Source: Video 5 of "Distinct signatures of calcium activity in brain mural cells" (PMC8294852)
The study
The authors use two-photon imaging in anaesthetised or awake adult mice and in acute brain slices to describe calcium signals in the mural cells of somatosensory cortex vessels (smooth muscle cells and several pericyte types), and test how vasoactive substances and neuronal activity affect them.

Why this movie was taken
It belongs to the slice experiments. U46619, a thromboxane A2 receptor agonist often used to give slice vessels an artificial tone, was applied at 100 nM to capillary pericytes (on vessels beyond the 4th branch order). The text describes short pulses of about 1 min; when the drug arrives in this movie is not stated. Mice are Pdgfrb-CreERT2 x Rosa26-LSL-GCaMP6s, so mural cells, and sparsely some astrocytes, carry the calcium sensor GCaMP6s (brighter when calcium rises). Texas Red dextran (70 kDa), injected before slicing, fills the vessel lumen; plasma is stationary. Panels left to right: Merge (GCaMP6s green, Texas Red red), TxRed alone, GCaMP6s alone. Recorded at 0.75 Hz (about 1.3 s per frame), played at 20 fps. Scale bar 10 µm.

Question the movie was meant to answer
Do calcium signal, cell shape or the vessel change when capillary pericytes are exposed to U46619, and if so, when and where?

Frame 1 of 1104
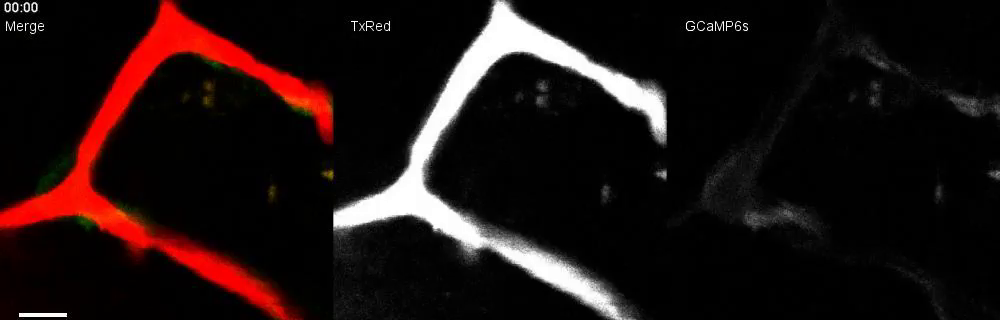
Capillary pericytes sit on the outer face of the endothelial tube, within its basement membrane, and send long, thin processes along it, often from a cell body lodged at a branch point. Here Texas Red plasma fills a continuous, open, branching lumen about 4 to 5.5 µm wide. GCaMP6s marks a faint bulge in the crook of the lower junction, probably a soma, with brighter stretches along the adjoining lower branch and the upper branch. Whether these belong to one pericyte or several cannot be told yet.

In other work, calcium signals in pericytes this far into the capillary bed come mainly from IP3 and ryanodine receptor stores refilled by Orai entry, and little from L- or T-type voltage-gated channels (PMC10164186). U46619 should engage this machinery: thromboxane A2 receptors couple through Gq to phospholipase C and IP3, and through G12 to RhoA (PMC2681257) and so Rho kinase, which can sustain contraction even at modest calcium. Pericytes beyond the 4th branch order carry little smooth muscle actin, so whether they answer with calcium, shape change or narrowing is the open question.

At this moment the soma is dim and no local constriction is obvious, but the brighter stretches of process could already be local calcium signals; one frame cannot tell them from thicker parts of the cell. Without flow or perfusion pressure, a later narrowing would more likely reflect force from the wall. The small extravascular spots visible in both channels are probably autofluorescent deposits, not calcium signals.

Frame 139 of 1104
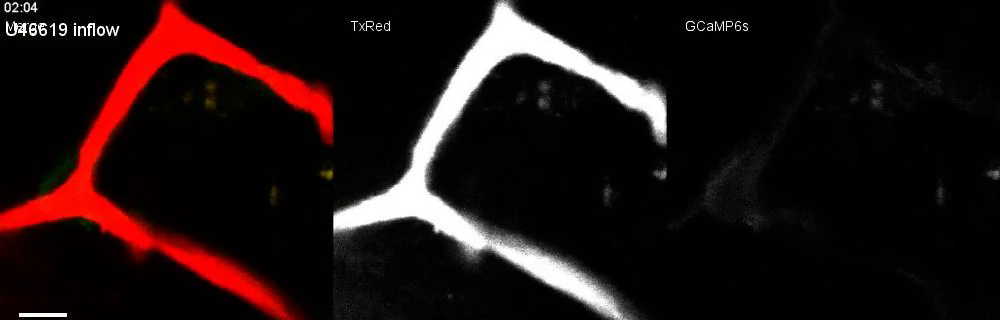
The capillary pericytes are spontaneously active before the drug acts, with calcium usually rising in separate stretches of their processes and only occasionally across the whole cell. GCaMP6s brightens near the upper junction at 0:21 and 1:00, midway along the connecting process at 1:22, and beside the lower junction at 1:44, each for a few seconds. The largest event is in the upper-branch process, which jumps at 1:08, stays high for about 10 s and fades by about 1:30. At 1:16 the soma and the other processes briefly join it, and at 1:28 the upper part of the soma and the base of the connecting process flash together, so the soma takes part too.

Such domains probably reflect local store release or channel entry, with buffering and pumps in thin processes limiting spread. The upper process staying bright while the soma is dim fits a semi-independent compartment, or a second pericyte.

The lumen keeps its width throughout (about 4.2 µm at the neck beside the soma), so this baseline calcium produces no visible constriction. U46619 inflow is marked from 1:54, but the processes are dim at 2:04; this is probably a lull between transients, as the drug may not yet have reached the cells.

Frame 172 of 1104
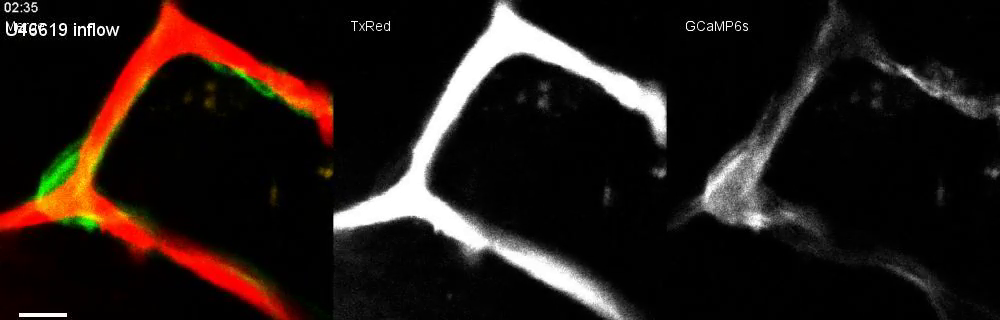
The capillary pericytes switch from local flickering to a calcium rise shared by the soma and its processes, probably their first response to U46619. One more local transient brightens the process beside the lower junction at 2:09 and fades by 2:13, which supports my reading of 2:04 as a lull. From about 2:19 to 2:24, some 25 to 30 s after inflow was first marked, the rise is different: GCaMP6s climbs in the connecting process and near the lower junction by 2:24, strongly in the soma by 2:29, and along the upper branch by 2:35. There is only one brief partial dip in the soma, and by 2:35 it is about seven times its resting brightness, well above any spontaneous event.

This widespread recruitment suits an agonist washing in and engaging Gq-IP3 store release, perhaps reinforced by store-operated entry, as found for Gq agonists in mid-capillary pericytes (PMC10164186). A spontaneous whole-cell event remains possible until its duration is known, since a brief, weaker one occurred at 1:16. Steady extravascular spots argue against a focus shift.

The lumen shows no narrowing and the soma no shape change, so calcium rises before any visible contraction.

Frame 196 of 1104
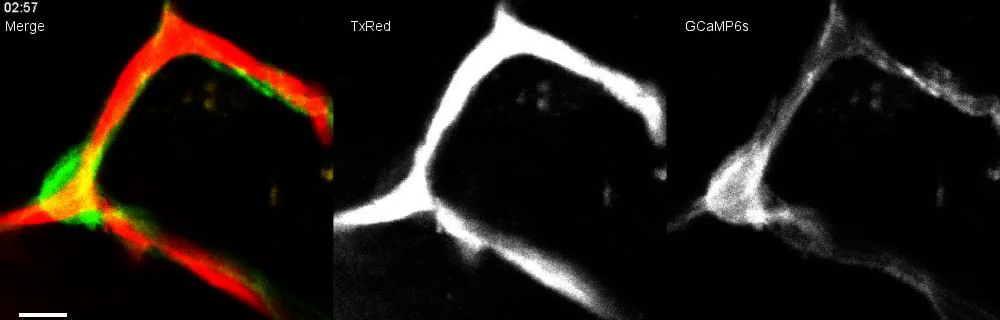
The capillary pericyte now pushes its calcium higher still, and the vessel beside its soma begins to narrow. GCaMP6s in the soma rises by about half again between 2:35 and 2:57 and is brightest around the lower junction, almost 40 s after the rise began; the processes hold or gain slightly. The earlier transients faded within seconds, so this persistence strengthens the case for U46619 over a spontaneous event.

From about 2:42 the lumen thins on all sides of the soma: by 2:57 the start of the lower branch has gone from about 5.5 to 4.6 µm, the side branch beyond the soma from about 5.2 to 4.2 µm and the neck of the connecting branch from about 4.4 to 3.8 µm. The connecting branch farther up and the upper branch change little. This order fits calcium-activated myosin, probably aided by Rho kinase, generating force near the soma. The extravascular spots remain in focus, but a local tilt of the lower branch could exaggerate its narrowing.

The inflow label is gone by 2:57, about a minute after it appeared, but the cell's response has not ended. The soma's outline is already about a tenth smaller, a first hint that the cell is drawing itself in.

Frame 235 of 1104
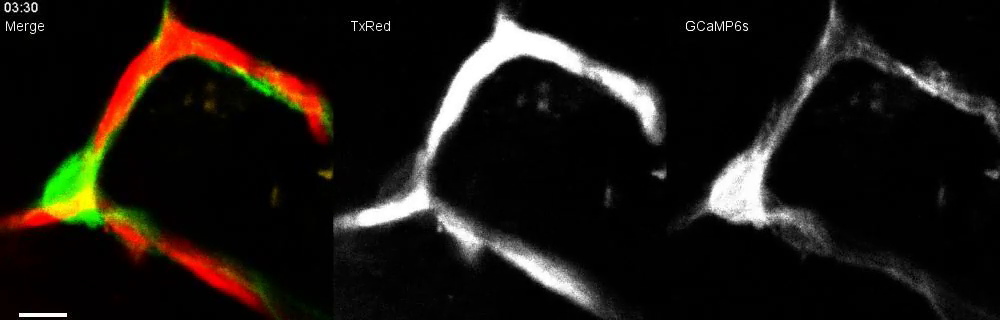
The pericyte's contraction now concentrates beside its soma, pinching the mouth of the connecting branch to a faint strand. Texas Red first thins and dims there around 3:02 to 3:07, and by 3:30 the neck is about 2.3 µm wide and much dimmer, while the junction has shrunk to a narrow wedge of half its former area and the connecting branch farther up stays wide. The lumen appears to squeeze plasma out of this segment. The upper branch also develops a shallower, dimmer waist beside its GCaMP6s-bright process, so some narrowing occurs away from the soma.

Soma calcium climbs further rather than decaying, becoming brightest at 3:30, over 30 s after the inflow label disappeared. Lingering drug, slow unbinding or continued calcium entry could sustain it; in mid-capillary pericytes without external calcium, U46619 responses die away within minutes (PMC10164186), which favours entry. Rho kinase probably helps to hold force. The soma does not swell into the space the lumen gives up: its outline becomes shorter and more compact, drawing back from the connecting and side branches as a contracting cell should, and the connecting branch bows slightly. The stable spots make a general focus shift unlikely, but local tissue tilt could add to the dimming.

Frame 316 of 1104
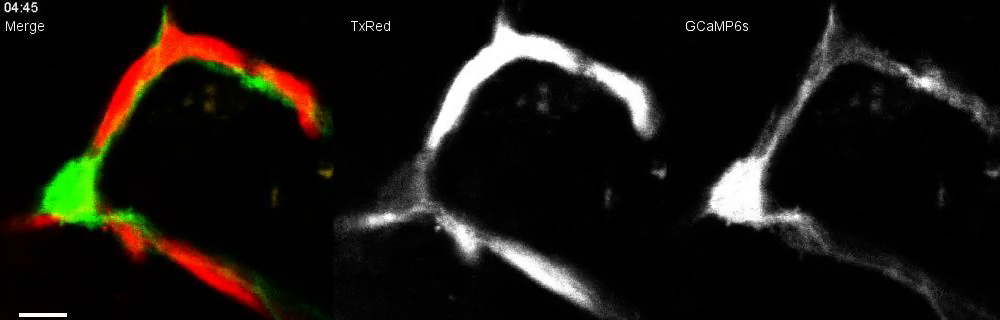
The pericyte's contraction spreads from the neck through the whole lower junction, nearly closing the lumen beneath its soma. The Texas Red wedge left there at 3:30 loses more than half its area by 4:07 and about four fifths by 4:45. The short side branch on the soma's far side, already slimmer since about 2:42, now collapses from about 3.8 to 1.5 µm, so all three arms are constricted close to the soma, while the connecting branch farther up stays wide. On the upper branch, the waist beside the bright process deepens into a sharper notch, a second, smaller site of constriction. This is much stronger than the roughly 20% narrowing reported at pericyte somata in rat slices given 200 nM U46619 (PMC9057602).

Soma calcium stays very high, more than two minutes after its rise, while the connecting process dims somewhat, so force is probably sustained mainly near the soma, perhaps with Rho kinase keeping myosin active. The soma draws itself together rather than filling out: its outline is now about a quarter smaller than before contraction, and it only looks fuller because plasma no longer overlaps it. The faint soma-shaped haze in the Texas Red channel is probably GCaMP6s bleed-through, but it is much dimmer than the strand in the neck, so some plasma probably still crosses there.

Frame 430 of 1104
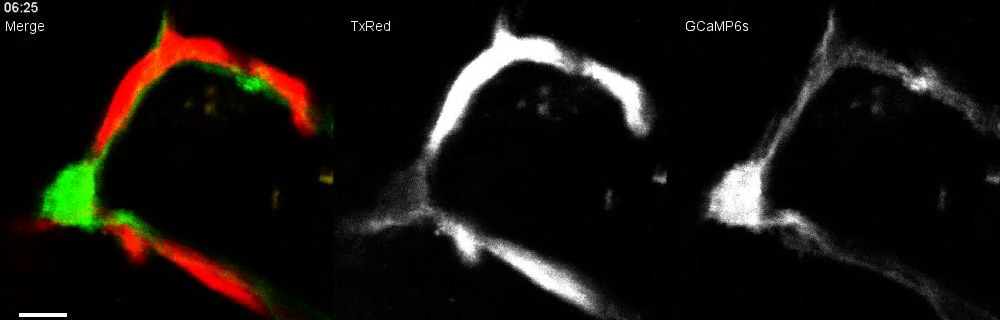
The pericyte has moved from closing the vessel to holding it closed, while its calcium starts to decline. Soma GCaMP6s is most saturated around 4:45 and loses saturated area steadily from about 5:10, with patches clear by 5:39 and more by 6:25; the connecting and upper-branch processes fade over the same period. Saturation could still hide an earlier start. The lumen beneath the soma does not reopen, and the soma stays drawn in, its outline shrinking slightly further.

Force outlasting peak calcium fits Rho kinase inhibiting myosin phosphatase, although calcium is still well above baseline and may suffice. Without flow pressure, little would push the lumen open even if force eased.

Constriction still progresses slowly elsewhere. Texas Red in the side branch beyond the soma fades to about half its 4:45 level, suggesting further plasma loss, though a slight tilt could contribute. On the upper branch, the notch beside the still-bright process deepens and lengthens from about 3 to 5 µm until plasma there is nearly interrupted. The connecting branch stays wide, so narrowing remains focal.

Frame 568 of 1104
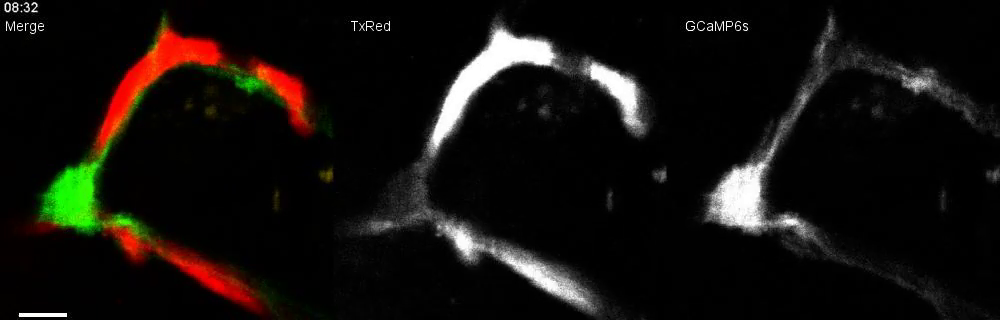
The pericytes keep the lower junction closed while the constriction on the upper branch completes and lengthens. There, Texas Red plasma is already nearly interrupted at 6:25, and the gap widens slowly from about 5 to 7 µm by 8:01, leaving two blunt plasma columns facing each other. The brightest part of the process beside it loses only about a tenth of its GCaMP6s signal meanwhile, so closure advances here while calcium is level or slightly falling. Slowly acting force, probably Rho kinase-supported, could explain this, as could plasma draining from a collapsed segment with no pressure to refill it. The gap's faint haze spans nearly the full vessel width, so a trapped blood cell excluding dextran could also contribute.

The soma remains bright and compact, with only a slow, patchy decline, and the process along the lower branch holds its brightness until the last few seconds. It then dims at 8:32 together with the extravascular spots, so a quick focus shift, not calcium loss, probably causes this late change and exaggerates the final widening of the gap. The connecting branch stays wide, and no segment reopens more than six minutes after the response began.

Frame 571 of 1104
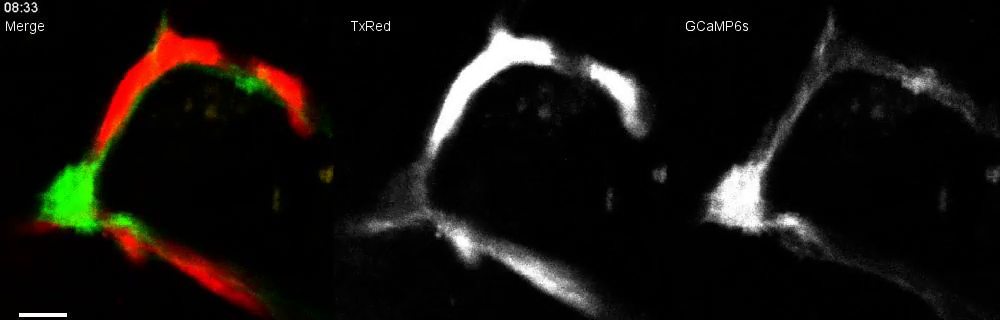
The pericytes keep the vessel in the same tonic, closed state. Soma GCaMP6s stays bright, the lower junction remains collapsed, the gap on the upper branch keeps its length, and the connecting branch stays wide. Little else is expected over this short step (8:32 to 8:33), because closure here has advanced over tens of seconds to minutes. The absence of any rebound is consistent with steadily held force, or with a collapsed lumen that has no pressure to refill it, but it cannot separate the two.

Texas Red in the lower branch looks slightly dimmer and softer next to the small bulge of plasma, and the neighbouring process also changes a little in outline. A shift this quick, affecting vessel and process together, is probably slight tissue movement or focus drift rather than new contraction. It strengthens my earlier caution about reading small brightness losses in this branch as plasma leaving it.

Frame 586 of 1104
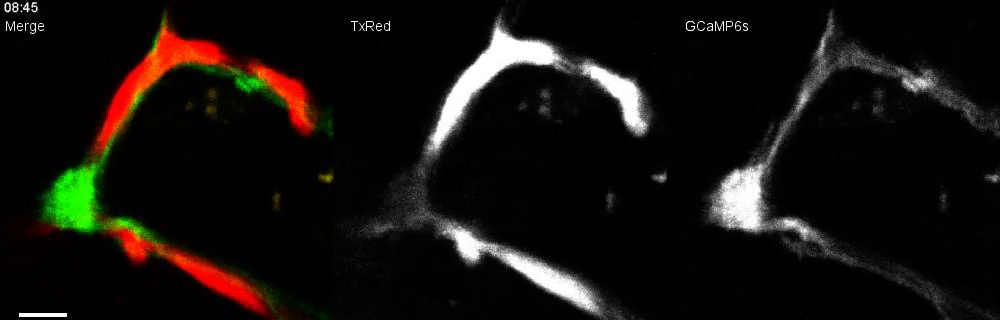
The pericytes keep holding the constriction, and nothing here points to renewed contraction or relaxation. The soma stays compact and bright with GCaMP6s, the lower junction stays closed beneath it, and the connecting branch stays wide.

What changes is probably the optical plane. From about 8:40 the lower branch's plasma brightens and sharpens and its processes resolve into finer strands, while the soma loses about a seventh of its brightness and the side branch beyond it fades. Extravascular spots, which cannot respond to the drug, sharpen too. Real refilling of the lower branch is therefore unlikely, especially as its neck by the soma does not open, and the soma's quick step down cannot be read as calcium clearance.

In the upper-branch gap, a thin, dim strand now links the two plasma columns. Closure there may be incomplete, with a narrow lumen moving in and out of focus, which makes a trapped blood cell somewhat less likely.

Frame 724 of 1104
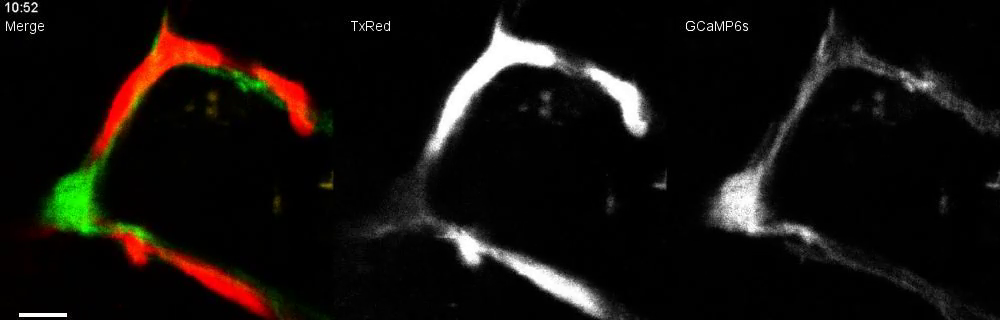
The pericyte's soma is now clearing calcium, yet the vessel beneath it stays closed and the second constriction still grows. Soma GCaMP6s falls steadily by about an eighth between 8:45 and 10:52, with no sudden step. The connecting process and the extravascular spots hardly change, and the process beside the upper-branch gap loses less, which argues against focus drift or general bleaching as the whole cause. Pumps and store reuptake are probably overtaking release and entry as receptor drive wanes, though calcium remains far above baseline more than eight minutes after the rise.

The lower junction does not refill. The upper-branch gap lengthens again, from about 5.6 to 6.9 µm, with its dim strand still visible, and the soma's outline tightens slightly further. This widens the separation between calcium and closure, consistent with Rho kinase-supported force; a collapsed lumen without refilling pressure would explain staying shut, but less easily the lengthening gap.

Plasma near the lower-branch neck stands out more in the merge, probably because overlapping GCaMP6s has faded, as its Texas Red signal does not rise.

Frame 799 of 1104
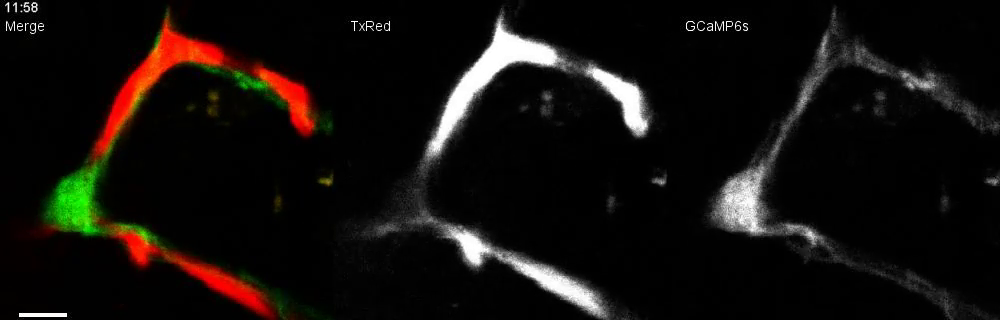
The pericyte goes on clearing calcium at an unchanged pace while the vessel stays closed. Soma GCaMP6s is dimmer and patchier at 11:58 than at 10:52, and the fall per minute matches that of the preceding two minutes, so no plateau has been reached. Extrusion and store reuptake still seem to outrun residual entry or receptor drive, although the sensor cannot separate these.

The soma keeps its compact outline, so there is no clear relaxation of the cell. The lower junction does not refill, and the upper-branch gap keeps its length and dim strand beside a still-bright process. Only the tip of the plasma column above the neck creeps about half a micrometre toward the junction and brightens a little, while the spots hold still; this could be the very first easing of the neck or a slight tilt. Closure almost ten minutes after the calcium rise therefore persists through a continuing decline, whether Rho kinase holds force or the lumen simply lacks refilling pressure.

Fine process strands beside the lower-branch plasma bulge resolve again from 11:03, probably through slight focus drift rather than process growth.

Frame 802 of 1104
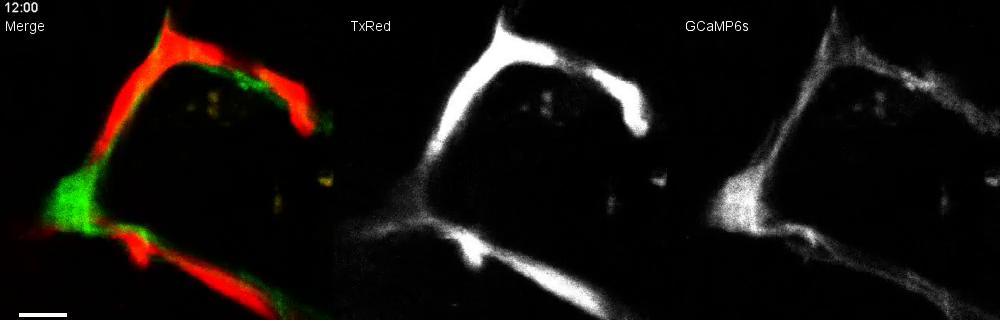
The pericytes continue their slow calcium decline, and no new calcium event or contraction can be identified between 11:58 and 12:00. Soma GCaMP6s keeps its patchy, intermediate brightness, the lower junction stays closed beneath the compact soma, and the upper-branch gap keeps its length beside the still-bright process.

GCaMP6s along the connecting process softens slightly, and the fine strands beside the lower branch blur near the plasma bulge while separating a little farther along it. Such small, mixed changes within about two seconds suggest slight tissue or focus movement rather than calcium leaving one process or the process remodelling. The plasma columns keep their outlines, so the vessel neither narrows nor refills.

Two seconds is too short to test the soma's decline, but long enough to have caught an abrupt local transient like those before the drug, and none stands out here.

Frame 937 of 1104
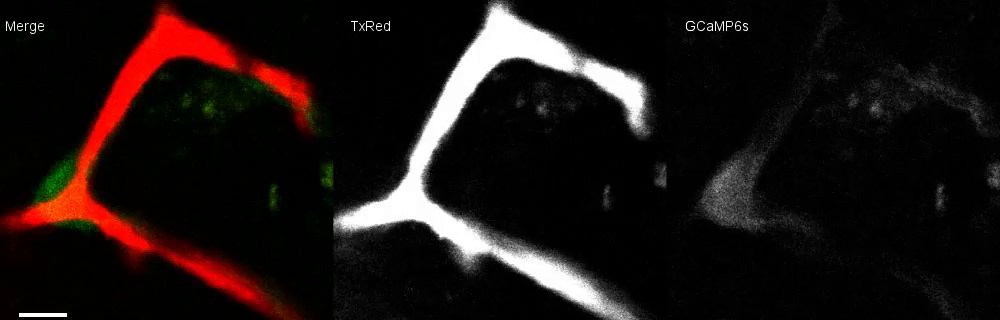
During the 30 min washout the pericyte relaxes and the lumen beneath its soma reopens, so U46619 neither killed the cell nor locked it in contraction. Texas Red plasma again runs unbroken through the lower junction into all three arms, at about the widths seen before the drug. GCaMP6s has fallen far below its drug level in soma and processes. The soma still looks about three times brighter than before the drug, but nearby spots are also up to twice as bright in this channel and dimmer in Texas Red, so settings or focus changed; calcium is largely cleared, and whether it is fully back to baseline cannot be told. The soma spreads out again along the outside of the junction instead of sitting drawn in over it.

As the drug leaves, Gq and Rho drive probably wane, and myosin phosphatase lets the wall recoil. Refilling without flow weakens my suggestion that lack of pressure alone kept the lumen shut, favouring held force. The order and speed of recovery are hidden in the gap.

Recovery is uneven: the upper-branch gap has shrunk to a short, dim notch, from residual tone or perhaps a trapped cell. Different focus or imaging settings could exaggerate the wider plasma, but not create the restored continuity.

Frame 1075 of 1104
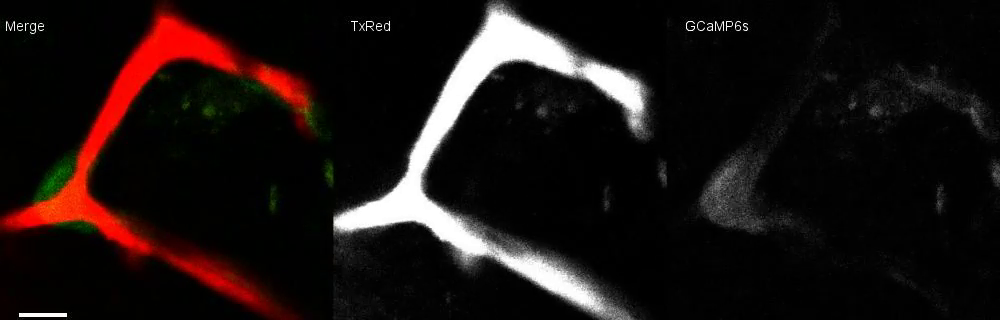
The recovered pericytes stay relaxed after washout, and local calcium activity has probably returned in the process along the upper branch. There, GCaMP6s along the stretch beyond the notch is steady for about the first 35 s of this interval, then roughly doubles with several peaks over the next minute, most clearly toward its far end, and falls most of the way back. The process beside the lower junction shows one small rise in the same minute. The nearby spots only fade slowly, so focus or gain does not explain these peaks. They resemble the compartmentalised signals before the drug, though they are dimmer and less frequent, and probably reflect local store release or channel entry without a shared agonist drive. The soma shows no event; its slow early dimming runs in step with the spots, so it is probably bleaching or drift rather than calcium clearance.

The local rise neither deepens the notch nor narrows the lumen visibly, as with baseline transients. Plasma remains continuous through the lower junction and the soma keeps its relaxed profile, so the reopening is stable over about two minutes. The notch does not resolve further, so recovery has stalled there, and residual tone and a trapped cell both remain possible.

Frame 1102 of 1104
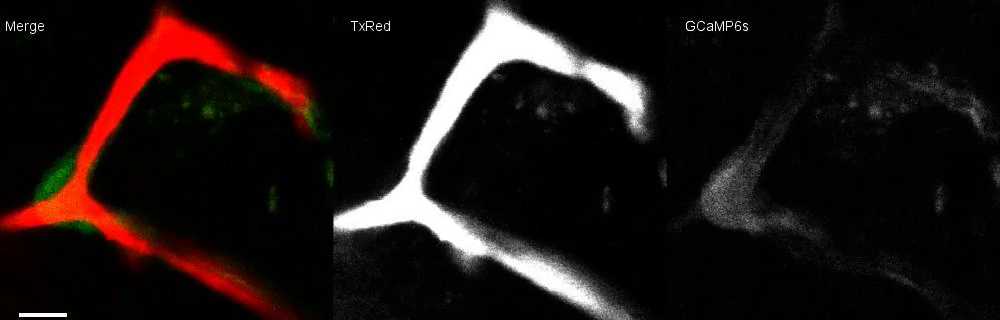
The relaxed pericytes probably show another calcium rise, which starts in the process along the lower branch and ends up shared. Over about the last 10 s, GCaMP6s brightens first in this process, in its far part and near the soma; by the very last frame it is about three times brighter there, and the connecting and upper-branch processes have brightened too. The soma gains about a quarter, while the nearby spots barely change. This resembles the brief shared event before the drug (1:16) more than a single isolated domain. However, fine strands also sharpen, so a slight return into focus could contribute, and the recording ends too soon to see whether the signal decays as a transient should.

The vessel does not respond: plasma stays continuous through the lower junction, the soma keeps its relaxed profile, and the upper-branch notch neither opens nor deepens. Modest, brief calcium is again tolerated without visible constriction. The closure during U46619 accompanied a much larger, sustained rise in the soma, probably with Rho kinase support, and largely reversed after washout, except at the notch.

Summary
Capillary pericytes wrap the endothelial tube with a soma at the lower junction and thin processes along its branches. Before the drug they showed brief GCaMP6s rises, mostly local, once longer in the upper-branch process (1:08 to about 1:30), and occasionally including the soma (1:16, 1:28), without narrowing. U46619 inflow was marked from 1:54 to 2:54. From about 2:19 to 2:35 calcium rose through the soma and processes, as expected from Gq-IP3 signalling. The lumen on all sides of the soma thinned from about 2:42, the neck was a faint strand by 3:30, and the junction was nearly closed by 4:45, while the soma became shorter and more compact. A second constriction on the upper branch left plasma nearly interrupted by 6:25 and a gap of about 7 µm by 8:01, while the connecting branch stayed wide farther up. Soma calcium was declining from about 5:10 and was still falling steadily at 11:58, yet nothing reopened. Myosin, probably supported by Rho kinase, would explain this. After 30 min washout, calcium was much lower, the junction was open and the soma spread out again, and process activity had probably returned.

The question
All three changed. Calcium rose first (frame 172), about 25 to 30 s after inflow was marked; narrowing followed within about 20 to 25 s (frame 196); and the soma drew itself in from then on, its outline about a quarter smaller by frame 316 and nearly half smaller by frame 799. Narrowing was strongest beside the soma, with a second site on the upper branch. Closure persisted at frames 571 and 799 and had largely reversed by frames 937 to 1102, except for the upper notch. The movie answers clearly for the occurrence, order and location of these changes in this vessel. It answers partly for drug latency, because arrival at the cell is unknown, and for recovery, hidden in the washout gap with changed imaging settings or focus. Without a vehicle or receptor-blocked control, causation is strongly suggested, not proven.

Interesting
1. Closure outlasts peak calcium (frames 430 to 799), and the upper gap even lengthens while soma calcium falls. Calcium sensitisation may hold force, but calcium stays above baseline. I am confident of the separation, less of its mechanism. A Rho kinase inhibitor given during the decline, with a non-saturating calcium sensor, would test it. Conversely, the upper process reached nearly its drug-level brightness for about 10 s before the drug without narrowing, so duration or a second signal probably matters.

2. The cell and its branches shorten together, partly reversibly. As the soma compacts, the connecting branch bows from under 1 to about 3 µm, and the visible end of the upper branch is drawn in by almost 4 µm, while nearby spots shift by about 1 to 2 µm. After washout the soma outline recovers about halfway or less, the bow mostly straightens, and the upper branch does not return. Pericytes may pull along vessels as well as squeeze them, though tissue movement or a changed focal plane could mimic part of this. Confidence is moderate. Tracking basement membrane and parenchymal landmarks in three dimensions would help.

3. The upper-branch notch persists after washout. It could be residual pericyte tone or a trapped blood cell; I cannot decide. Labelled blood cells, a vasodilator and image stacks through the site would distinguish them.

